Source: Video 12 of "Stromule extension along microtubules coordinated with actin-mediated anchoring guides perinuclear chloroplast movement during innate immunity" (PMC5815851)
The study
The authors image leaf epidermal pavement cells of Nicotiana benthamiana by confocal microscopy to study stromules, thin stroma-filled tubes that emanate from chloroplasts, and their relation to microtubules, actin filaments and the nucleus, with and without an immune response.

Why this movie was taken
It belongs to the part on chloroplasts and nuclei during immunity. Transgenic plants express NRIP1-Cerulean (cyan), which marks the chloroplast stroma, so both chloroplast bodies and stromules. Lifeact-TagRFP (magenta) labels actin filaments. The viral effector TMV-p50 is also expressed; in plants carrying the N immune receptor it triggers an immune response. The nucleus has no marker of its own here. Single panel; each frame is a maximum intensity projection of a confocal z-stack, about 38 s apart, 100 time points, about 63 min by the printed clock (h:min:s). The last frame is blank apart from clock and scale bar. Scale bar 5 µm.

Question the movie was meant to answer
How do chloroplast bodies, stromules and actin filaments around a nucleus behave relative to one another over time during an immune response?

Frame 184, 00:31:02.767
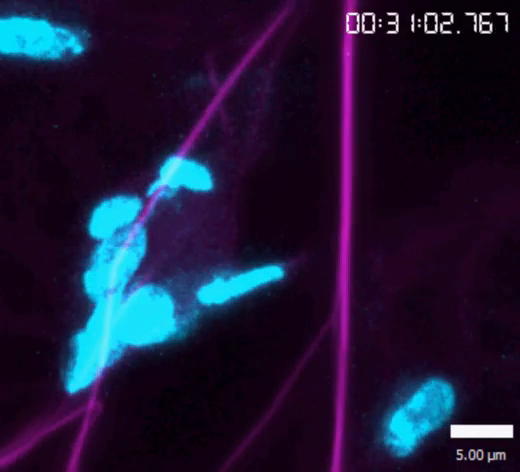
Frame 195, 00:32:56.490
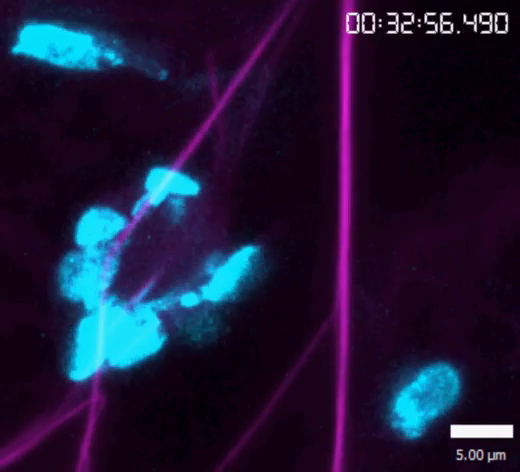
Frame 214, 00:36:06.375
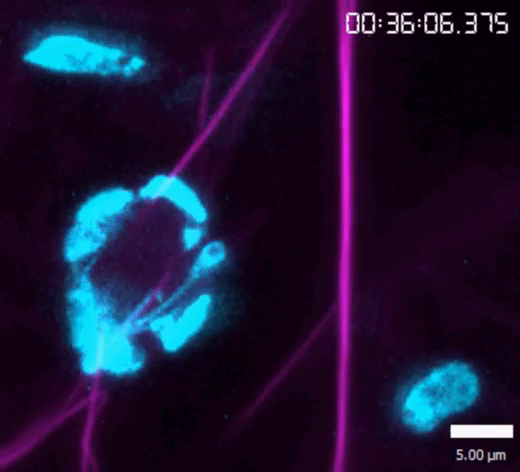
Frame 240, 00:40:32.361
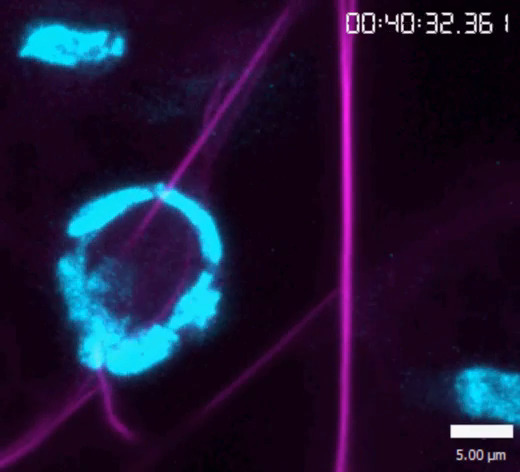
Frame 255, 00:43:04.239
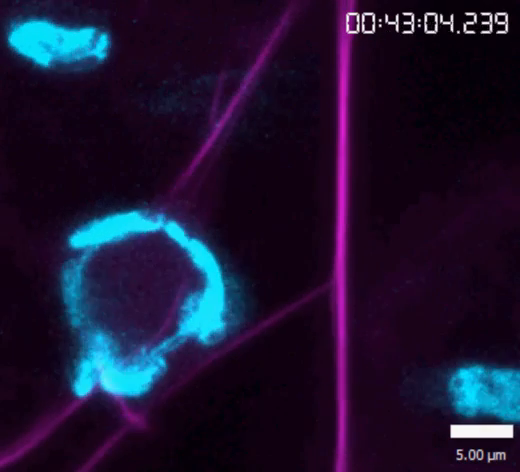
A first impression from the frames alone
A hollow-looking stromule bulb stays in place and fills into a chloroplast-sized body. Seen: at 36:06 a ring-shaped bulb with a dim centre sits at the end of a long thin tube, close to where the upper end of the outlying chloroplast lay at 34:12. By 38:00 it is solid, and by 40:32 it is a knobbly body while the tube is no longer visible. Inference: the bulb may be the trailing end of the same plastid that later refilled, so one chloroplast was drawn into two lobes joined by a stromule. It may instead be a second small plastid uncovered when the first slid away. The dim centre could be a cup around another organelle, a starch grain or thylakoids that exclude stroma.

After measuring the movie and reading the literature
Hollow chloroplast lobe fills beside a plant nucleus
In one event beside one plant-cell nucleus, a ring-shaped swelling at the end of a thin chloroplast tube turned solid within 38 seconds, touched a neighbouring piece and ended as a body the size of a whole chloroplast, more likely a second chloroplast coming into view or pulling itself in than half of the one that slid away.

Chloroplasts in leaf epidermal cells send out thin stroma-filled tubes, stromules. In this movie an outlying chloroplast arrives at a nucleus ringed by others and slides down its edge. What does it leave behind? The deciding tests (single z-slices, chlorophyll, bleaching across the tube) cannot be run on this file, so plastid identity and cause stay untested.

Seen, in one event: as the chloroplast slides down (frame 207) a dim lobe shows at its upper end. In the next two time points it is a bulb about 2 µm wide with a dim centre of about 0.7 µm, on a thin tube. The centre reads about 120 against a rim of 136 to 220, so it is partly filled. One step later it is at the display ceiling, and by frame 248 its bright area has gone from 168 to 1205 pixels, a chloroplast's size. Two corrections: a triangular piece beside the top chloroplast joins at frame 222 and supplies one knob, and the bulb stays put for only about two minutes.

The first reader leaned towards one chloroplast drawn into two lobes. I lean, at about 55%, towards a second plastid. The sliding chloroplast keeps a full-sized area, 1301 to 1548 pixels over frames 199 to 218, although it loses 211 pixels while the bulb gains 344. The tube runs past it towards the lower cluster. A faint patch holds its position at the bulb site in four of four earlier time points while the slider moves. A halo control was mixed: the patch beats the outer haze in three of four, but loses at frame 203, and it first appears just as the slider shortens from 94 to 67 pixels and sheds a bead. The two-lobe reading therefore keeps about 30%. The display is clipped and the frames are projections, so area is not mass and a change of focus alone could explain much.

Rings are not special to this event. In Video 7, three of three plastids chosen by eye show a ring or hole at some time, and in one a dim, ringed lobe turns solid; the full sequence was seen in none of five other movies. Starch has been reported as dark areas in stroma of agroinfiltrated N. benthamiana, but a centre lost in 38 s suits a change of shape or height better.

The paper uses this movie for the earlier retraction. Figure 9A ends at 30 min, Figure 10 and its supplement give counts, and the passages read do not mention the bulb. The nearest known process is its own stromule-directed movement. What is left as new is a single unexplained instance of plastid shape change. Transfer of stroma through the tube into a waiting lobe is possible but unsupported beyond timing.

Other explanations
1. One chloroplast drawn into two lobes joined by a stromule (first reader's preferred reading): about 30%, raised after a check. For: the dim lobe is continuous with the slider in projection at 207; the patch appears as the slider shortens from 94 to 67 px; bumps on its flank at 180-188; slider falls 1515 to 1304 px while the bulb rises. Against: loss (211) is smaller than gain (344); both bodies end chloroplast-sized; the patch does not travel with the slider.
2. Focus and display alone, an out-of-slab plastid rising into the stack with clipping hiding its interior: about 30%, overlapping with the best reading, so the figures do not add to 100. For: dim bodies turn solid elsewhere in this movie and in 1 of 3 Video 7 plastids; left plastids dim as right ones brighten. Against: the tube visibly thickens from the bulb end.
3. Fusion of bulb and triangle: under 5%. Contact in projection at 222 does not show continuity.
4. Cup around a mitochondrion or peroxisome (dim centre only): about 10%. Size is compatible; no marker.
5. Noise, splice or compression: rejected; the ring is in two acquired time points and the movie changes at every regular step.

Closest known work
PMC5815851 (source; passages and figures opened): nearest. A chloroplast body follows its own stromule. New here: in the same movie, after the published panels, a partly hollow tube-end bulb becomes solid and then a chloroplast-sized body; what causes it is open.
PMC4062310 (passages opened): in agroinfiltrated N. benthamiana epidermis, starch seen as stroma-marker- and chlorophyll-free areas in plastids, with plastids gathered at nuclei. Same: dark areas within stroma. Differs: no tube-end ring, no time course; those images not shown.
PMC10726010 (passages opened): epidermal plastid movement and stromule extension and retraction tied to ER contacts. Same: plastid shape change. Differs: no hollow tip becoming a body in the passages read.
PMC5498514 and PMC11376375 (search openings only; not opened): plastid-nucleus distance and stromules; amyloplast replication with stromules.

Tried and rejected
Halo control for the faint patch: mixed, as reported; it weakened the two-plastid reading from 65% to 55%. Point samples at (217,260) for frames 199-203 are contaminated by the slider and are not used. Automated hole search: finds many small holes in ordinary stroma and between plastids, so a hole alone is not distinctive; output was cut off at frame 135, so no count is taken. Integrated signal: cluster 2282k to 2004k over 207-222, right-hand box 539k to 571k; uninformative because of clipping and plastids crossing the box. Ring-profile script re-centred on the bulb edge at 207; those numbers were dropped for the pixel tables. Earlier dim patches at frames 109-143 could not be followed through 147-188.

